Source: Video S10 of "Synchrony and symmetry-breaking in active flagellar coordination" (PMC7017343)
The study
The author uses high-speed light microscopy to compare how single-celled algae with 2, 4, 8 or 16 flagella coordinate and use them, in freely swimming cells and in cells held on micropipettes.

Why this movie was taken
It belongs to the part on Pyramimonas octopus, a unicellular alga with eight flagella that emerge from the anterior of the cell and have no reported structural differences from one another. The movie shows a free-swimming cell; no mutation, drug or stimulus is mentioned for it. It is a single greyscale panel of unlabelled cells, with no fluorescent marker. Swimming is three-dimensional and cells can rotate about their own axis, so flagella can go in and out of focus. The clock at top right is in milliseconds and runs from 0 to 329 over 330 frames, about 1 ms per frame. The black bar at top left is a scale bar; its length is not given in the text available.

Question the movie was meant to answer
How are the flagella positioned, and how do they move, while the cell swims?

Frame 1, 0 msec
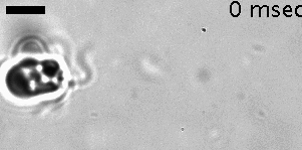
Pyramimonas octopus is a single-celled green alga that swims with eight flagella rooted at its anterior end. In flagella like these, dynein motors slide the microtubules of the axoneme against one another, producing bends that travel along the shaft. At this size viscosity dominates, so the cell gains ground only if each flagellum's cycle is asymmetric and stops almost as soon as propulsion stops. With eight apparently equivalent flagella, the cell must also set their relative timing. In related algae, contractile fibres linking the basal bodies help do this, and similar links probably act here. The movie asks where the flagella sit and how they move during free swimming.

The cell body holds dense lobes, probably chloroplast, with bright refractile inclusions between them that may be starch or other storage bodies. One flagellum leaves the anterior end and curves sharply ahead of the cell, while another lies back along the flank, so the flagella are not all in the same posture. An arched structure beside the body may be a strongly bent flagellum, partly out of focus. Fewer than eight can be resolved, as expected when they surround the cell in three dimensions. A single instant cannot show whether the cell is moving or which flagella are beating.

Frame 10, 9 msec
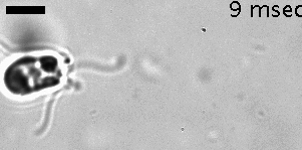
The flagella are propagating bends from base toward tip, and the three best-resolved ones do so at different phases. The flagellum ahead of the cell unrolls: its hook moves outward, leaving a lengthening, nearly straight shaft behind it. The flank flagellum peels away from the body and unfolds sideways as its bend runs to the tip. Both resemble recovery strokes, in which dynein-driven sliding keeps a flagellum folded, reducing drag, while it is brought forward. The arch beside the body travels rearward, which supports reading it as a bent flagellum; its shaft then lies against the flank.

The cell body first edges forward slightly, then slips back by about a tenth of the scale bar while the debris stays put. Forward-moving flagella probably push it back at this scale, with too little opposing thrust from the others. The dark spots at the anterior may be flagella seen end-on, so other phases remain hidden.

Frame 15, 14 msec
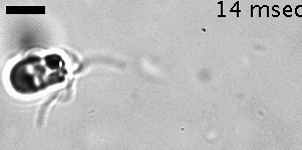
The cell has switched from slipping back to advancing, probably because rearward-driving flagella now outweigh those being brought forward. Its body gains about 0.15 scale-bar lengths, slowly at first and faster over the last 2–3 ms, while the debris stays put. With viscosity dominating, this rising speed reports thrust building almost instantaneously, not momentum.

The likeliest contributor in view is the flank flagellum: its tip hook straightens by about 11 ms, then its shaft shifts rearward relative to the body while its base bends, which fits the start of a power stroke. Ahead of the cell, the leading flagellum loses its hook and bows into a smooth arc, so its earlier bend has probably run off the tip as a new one forms.

The dark spots at the anterior open into shafts curving back over both shoulders, supporting the end-on reading. These hidden flagella may supply part of the thrust, but their full strokes cannot be followed.

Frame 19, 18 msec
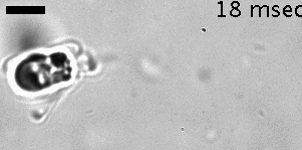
The flagella are sending bends outward on several sides of the anterior at once, and the cell still advances, though already more slowly. Its body gains about 0.12 scale-bar lengths in 4 ms, covering about 0.04 per ms at first and half that by the end, with no slip back. Net forward thrust therefore persists but fades through this part of the cycle.

On the flank, a sharply focused shaft with a fold seen end-on appears over the blurred one at 15–16 ms. The fold runs out to a small hook near the tip, leaving a straight shaft slanting back from the anterior. This is either the next bend on the same flagellum or, since the focus differs, a neighbour beating behind it, which weakens my earlier reading of a simple power stroke. On the opposite flank, another bend sweeps along the body and passes its rear end, while a new arch rises over that shoulder.

The leading flagellum develops a tight fold near its base, and its outer part shortens and blurs, probably leaving focus. Rearward-travelling bends could push the cell forward, but each flagellum's share cannot be separated here.

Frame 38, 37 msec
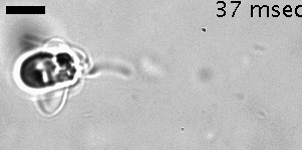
The cell's flagellar cycle now repeats, and its progress comes in pulses: the slowing I saw last becomes a stall. The body slips back slightly until about 29 ms, holds until about 31 ms, then gains about 0.2 scale-bar lengths by 37 ms. Its long axis also rocks toward level and back, so thrust is probably unequal around the anterior.

During the slip, the leading flagellum unrolls its fold from base to tip and stretches nearly straight ahead, repeating its first sequence and supporting a recovery stroke. The arch on one flank opens outward into a slanting shaft, which swings back toward the body as the advance resumes. On the opposite flank, two folds follow one another: a blurred one grows near the anterior at 28–32 ms and fades, and a sharper one emerges beside the flagellar bases at 32–34 ms and becomes a broad loop by 37 ms. They probably belong to two flagella at different depths and phases.

The leading posture recurs after about 20 ms (roughly 50 Hz). The flanks are out of step, but because one flank alone carries staggered flagella, timing is probably set flagellum by flagellum, perhaps through basal-body coupling, rather than side against side.

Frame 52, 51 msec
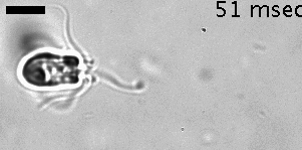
The cell completes another flagellar cycle, and its progress again weakens when flagella unfold forward and outward. The body gains about 0.09 scale-bar lengths by 42 ms, nearly stalls until about 49 ms, then edges forward again. Thrust and drag probably almost cancel during that pause.

The leading flagellum forms a tight fold near its base at 39–42 ms, and the fold runs outward to become a small hook by 49 ms, leaving the shaft nearly straight by 51 ms. It reached this posture about 20 ms earlier, which supports the 50 Hz estimate. An arch on one flank opens almost in step with it. The opposite flank's loop unfolds by 42 ms, then its shaft lies back while a blurred fold grows beside it, nearer the anterior, as one did about 18 ms before. Two flagella on that flank therefore probably keep their stagger from beat to beat.

As the body levels, its inclusions change pattern and two clusters of dark spots appear at the anterior, probably flagellar bases or shafts seen end-on. The cell may be rolling slightly, which would bring different flagella into focus.

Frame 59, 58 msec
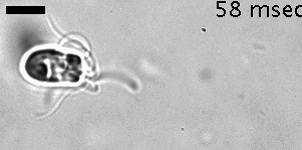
The cell is moving from the recovery-like phase into renewed advance, repeating the posture of about 20 ms earlier. The body barely gains until about 54 ms, then moves forward by roughly 0.08 scale-bar lengths and drifts sideways by about as much. This combination suggests that flagellar forces are unequal around its axis.

The leading flagellum loses its tip hook by 53 ms, stretches out straight, then bows into an arc, probably as its next bend starts near the base. The flank flagellum that had just opened swings rearward, which fits a power stroke and may supply much of the advance. A new arch emerges beside its base at 56–58 ms, where dark spots had sat, strengthening their reading as folds or shafts seen end-on. On the opposite flank, a flagellum unrolls its bend outward to the tip while another forms a short fold at the anterior. Neighbours on the same side can thus differ in phase, so the beat is not simply two alternating groups.

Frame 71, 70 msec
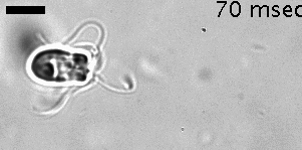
The cell stays in net propulsion through much of another beat, while flagella on its flanks carry bends rearward. Its body gains about 0.15 scale-bar lengths, slowly until 60 ms and then fairly steadily, with no clear slip back.

The leading flagellum folds near its base at 62–64 ms, then unrolls outward until only a tip hook remains at 70 ms. It passed through similar stages about 21 ms earlier, so the beat is probably nearer 45–50 Hz. This time the body advances during the unrolling, so that flagellum's recovery-like motion alone does not explain the earlier stalls; the combined phases of all eight probably matter.

On one flank, the arch travels rearward and opens, while the next fold rises nearer the anterior and grows into a broad loop by 70 ms. On the other, the short anterior fold runs backward until two shafts lie nearly parallel at 68 ms. Some neighbours may therefore beat almost together while others are staggered, although overlap prevents counting groups.

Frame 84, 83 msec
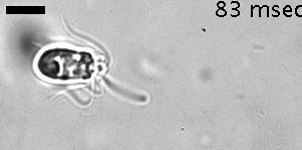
The cell passes through another stall and advance, and two flagella now unroll one after the other ahead of it. The body barely progresses until about 76 ms, then gains most of its 0.17 scale-bar lengths by 83 ms.

The first leading flagellum loses its tip hook and straightens by 74–76 ms. A second appears beside its base at 72–74 ms, and its dark end travels outward, probably a fold seen end-on and bent out of the focal plane. My "leading flagellum" may therefore have been different flagella at different times, so its repeats time the cell's beat rather than one shaft's.

On one flank, the broad loop opens outward during the stall, then swings back toward the body during the advance, supporting a recovery-then-power sequence. On the other, shafts settle rearward and two staggered new loops emerge by 83 ms. The inclusions and anterior spots change pattern again, consistent with rolling that brings other flagella into focus.

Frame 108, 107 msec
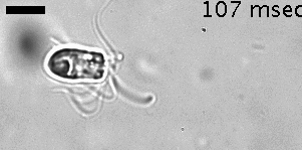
The flagella complete another staggered beat cycle, and the cell advances in two pulses with a small slip back between them. Its body gains about 0.1 scale-bar lengths by 91 ms, slips or stalls until about 99 ms, then gains about 0.2 by 107 ms, mostly in the last 4 ms.

During the pause, a leading flagellum carries its fold outward while two loops on one flank open. One travels rearward; the other extends into a long sideways shaft that starts tilting back as the advance resumes, which fits recovery then power stroke. The opposite flank's loops have already unrolled into rear-slanting shafts by 91–95 ms and re-form by 107 ms, so the flanks remain about half a cycle apart. Similar postures at 83 and 107 ms suggest a cycle nearer 24 ms (about 42 Hz), slower than I estimated.

The body rocks, and its anterior shows two dark lobes, probably chloroplast, before bright inclusions return. This could be wobble rather than the steady roll I suggested.

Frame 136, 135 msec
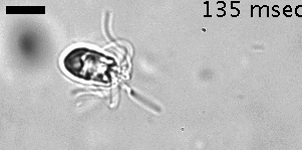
The cell converts one burst of flagellar strokes into rapid advance, then nearly stalls while several flagella re-form and unroll their bends. Its body gains about 0.2 scale-bar lengths by 112 ms, creeps until about 130 ms, then advances by roughly another 0.1.

During the stall, the leading flagellum carries a tight fold outward and straightens ahead. On one flank, an arch runs to the rear while a neighbour unrolls a large loop into an outward shaft, showing staggered timing again. The opposite flank's shafts settle rearward, then a new loop forms at 120–122 ms and opens by 130 ms, close in time to that outward shaft. The flanks therefore do not stay strictly half a cycle apart as I said, unless rolling has brought different flagella into view. The fold near the base of the leading flagellum at 110–112 ms recurs at 135 ms, again a cycle of about 24 ms.

Meanwhile the cell's axis tilts progressively, suggesting unequal thrust. By 135 ms the body looks shorter and its anterior notched, probably because it is pitching or rolling to expose the pit where the flagella emerge.

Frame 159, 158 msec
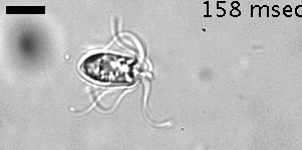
The flagella complete another beat of about 20 ms, and the cell again advances, stalls and advances, gaining about 0.45 scale-bar lengths in all. The body gains roughly 0.2 by 143 ms, barely moves until 150 ms, then gains about 0.2, mostly in the last 4 ms.

During the stall, a leading flagellum carries a hairpin fold outward: its returning outer part lies beside the shaft, then shortens to a tip hook, although two overlapping flagella could look similar. One flank's loop opens almost in step into a sideways shaft, whereas the other flank's loop has unrolled earlier, by 146 ms, and is replaced by new loops.

As the advance resumes, the leading shaft swings from ahead to sideways, and the body's tilt, greatest near 150 ms, quickly levels. That turn fits a power stroke on one side pushing the anterior away, so the earlier tilt was at least partly a beat-linked rocking. The inclusions also change pattern, suggesting some roll.

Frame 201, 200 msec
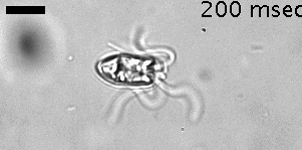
The flagella drive the cell clearly backward before pushing it forward in one strong burst, when shafts on both sides swing rearward nearly together. The body gains about 0.13 scale-bar lengths by 162 ms, when flank flagella already trail along it. It then slips back nearly 0.2 by 173 ms, the largest backslip so far: the leading-side flagellum carries its bend ahead while the opposite flank's loop unrolls outward, so recovery strokes on both sides probably coincide. It regains about 0.15 by 179 ms, then a further third of a scale bar by 186 ms while the leading shaft swings sideways and the flank shafts sweep in, fitting shared power strokes. It stalls again to 200 ms as new folds form and open.

The anterior tilts at 172 ms and levels by 186 ms, another beat-linked rock. Similar leading-side postures recur after about 21–28 ms, so the beat may be nearer 40 Hz than 50.

A dark band emerges near the rear of the body and persists as it levels. Slow roll could expose it and bring different flagella into view, but the bright rim around the body also narrows, so a changing depth in focus may contribute.

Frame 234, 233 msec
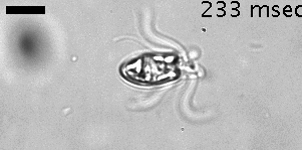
The flagella repeat a similar cycle twice, and each repeat drives a forward pulse. The body gains about 0.3 scale-bar lengths by 211 ms, slows almost to a stop by 222 ms, then gains another 0.3, faster at the end. Postures at 200, 206 and 211 ms closely recur at 222, 228 and 233 ms, giving a beat near 45 Hz, between my last two estimates.

During both pulses, the leading-side flagellum swings from ahead to sideways with its tip trailing forward, fitting a power stroke. On the opposite flank, a folded loop opens outward, then swings rearward, so thrust probably comes from overlapping, slightly offset strokes. During the slow phase, those shafts lie along the body while a blurred arc reaches ahead, fitting recovery.

The axis also rocks once per beat, suggesting that the strokes do not balance around the anterior. The rear dark band persists while the anterior inclusions gradually change, consistent with slow roll. Some flagella probably remain out of focus, so I cannot assign all eight phases.

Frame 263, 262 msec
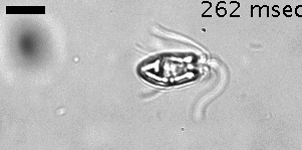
The flagella complete one more cycle, and here recovery and power phases separate clearly into backward and forward motion. The body gains slightly by 238 ms, slips back about 0.1 scale-bar lengths by 248 ms, then advances about 0.5 by 262 ms, fastest between 252 and 257 ms.

During the slip, the leading-side flagellum carries its bend outward, hooks ahead at 243 ms and unrolls forward by 248 ms. On the opposite flank, trailing shafts fold near the base and rise into a broad arch. Both then swing sideways and rearward, so recovery and power strokes nearly coincide on these two sides, which probably explains both the backslip and the strong burst. Another flagellum forms a compact loop beside the body at 257 ms, during that burst, so not all eight share this phase.

Postures at 233 and 238 ms recur at 257 and 262 ms, giving about 42 Hz. The axis tilts most at 248 ms and levels again, so the rocking remains tied to the beat.

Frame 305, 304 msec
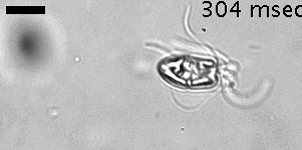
The flagella run through nearly two more recovery and power sequences, and the cell gains about half a scale-bar length overall. The body slips back about 0.14 by 271 ms, regains about 0.1 by 276 ms, then gains about 0.3 by 283 ms. It advances only slowly to 297 ms and speeds up modestly by 304 ms.

The slip coincides with shafts on one flank bending outward and the leading-side flagellum reaching ahead. By 276 ms these have unfolded into an outward hook and a loop, and the burst follows as they sweep rearward. At 297 ms two or more shafts on that flank arch outward together, then partly swing back, suggesting near-synchronous neighbours. On the leading side, a compact loop beside the body at 283 and 304 ms, as at 257 ms, shows a staggered partner that keeps its timing.

Similar postures recur after roughly 21–25 ms, so the rhythm holds near 40–48 Hz. The axis tilts most at 273 and 297 ms, again once per beat. The rear inclusions persist while anterior ones shift, so any roll is slow relative to beating.

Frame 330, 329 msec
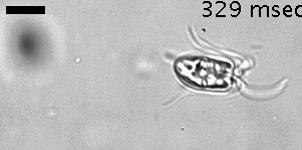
The flagella finish the movie with one more full cycle, and the cell gains about 0.4 scale-bar lengths with no clear backslip. The body advances about 0.1 by 308 ms, creeps until 316–321 ms, then gains more than half of the total by 329 ms.

During the slow phase, one flank raises a new arch in front of a trailing shaft, while the leading flagellum re-forms as a compact loop and unrolls ahead. The advance quickens as the flank shafts sweep rearward nearly parallel, fitting near-synchronous power strokes. The opposite flank's loop at 304 ms has opened into a trailing shaft by 308 ms; both postures recur at 325 and 329 ms, giving about 48 Hz for a staggered partner.

The axis again tilts during the slow phase, and much of the inclusion pattern at 304 ms returns by 325 ms, so some changes I attributed to roll are probably beat-linked wobble. The cell thus appears to combine near-synchronous neighbours with offset groups, probably through basal coupling, though the movie never resolves all eight phases.

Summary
*Pyramimonas octopus* swims by sending dynein-driven bends along flagella that arise from its anterior, recovering them outward or forward and sweeping them rearward. With inertia negligible, body velocity follows the summed flagellar forces almost immediately. Over 329 ms the body gained about 4.4 scale-bar lengths, nearly three body lengths, in 14 pulses separated by stalls or small backslips. Pulses came every 20–29 ms, on average 24 ms (about 42 Hz), so each beat carried the cell about a fifth of its length. That is roughly 8–9 body lengths per second, slower than published runs of about 428 µm/s in 17-µm cells [PMC7616082], though motion in depth is not seen here. Early on, the flanks looked out of step, but one flank alone carried staggered flagella (28–51 ms). Later, recovery strokes on both sides sometimes coincided, giving backslips at 162–173 and 240–248 ms, the second followed by the strongest burst (252–257 ms). Compact loops beside the body at 257, 283 and 304 ms showed that other flagella kept different phases. The axis often rocked with the beat. The body outline sharpened until about 200 ms, so changing focus may explain some inclusion changes I attributed to roll.

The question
The movie answers partly. Flagella emerge around the anterior and curve back over both flanks, while one or more reach ahead (83, 200, 329 ms). They carry base-to-tip bends, unroll outward or forward (39–51, 238–248 ms), then sweep rearward as the body advances (179–186, 252–262 ms). Timing is neither fully synchronous nor simple two-group alternation: neighbours sometimes move nearly together while others are offset (297–304, 325–329 ms). Other work describes runs as a rotary breaststroke in which diametrically opposed flagella beat together [PMC7616082, PMC9683786]. An end-on movie of another cell in this study agrees: opposite flagella tend to extend together, and those a quarter-turn apart do not. The in-step flanks and staggered loops here fit that gait, but this side view cannot prove it. Some double contours may be the edges of one defocused shaft, and all eight are never resolved together, so phase order and pairing remain unknown for this cell.

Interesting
First, thrust comes in one clear pulse per beat, sometimes with a backslip. Four opposed pairs spaced evenly through the cycle should push more smoothly, so the pairs may be unevenly phased or unequal in thrust. I am confident of the pulsing, but not its cause; multi-plane high-speed imaging that tracks all eight could decide.

Second, the body often rocks once per beat, tilting most near 148, 172, 248 and 297 ms and levelling as it advances. Strokes may be unbalanced around the anterior, perhaps aiding steering or helical swimming. I am fairly confident of the rocking, but not its function. Three-dimensional tracking with flagellar force reconstruction could test this.

Third, flagella with no reported structural differences hold different phases for several beats. Basal fibres might set the order, or hydrodynamic coupling might. Confidence is low to moderate. Electron tomography of the basal apparatus, plus phase tracking in held cells under altered viscosity or imposed flow, could separate these.

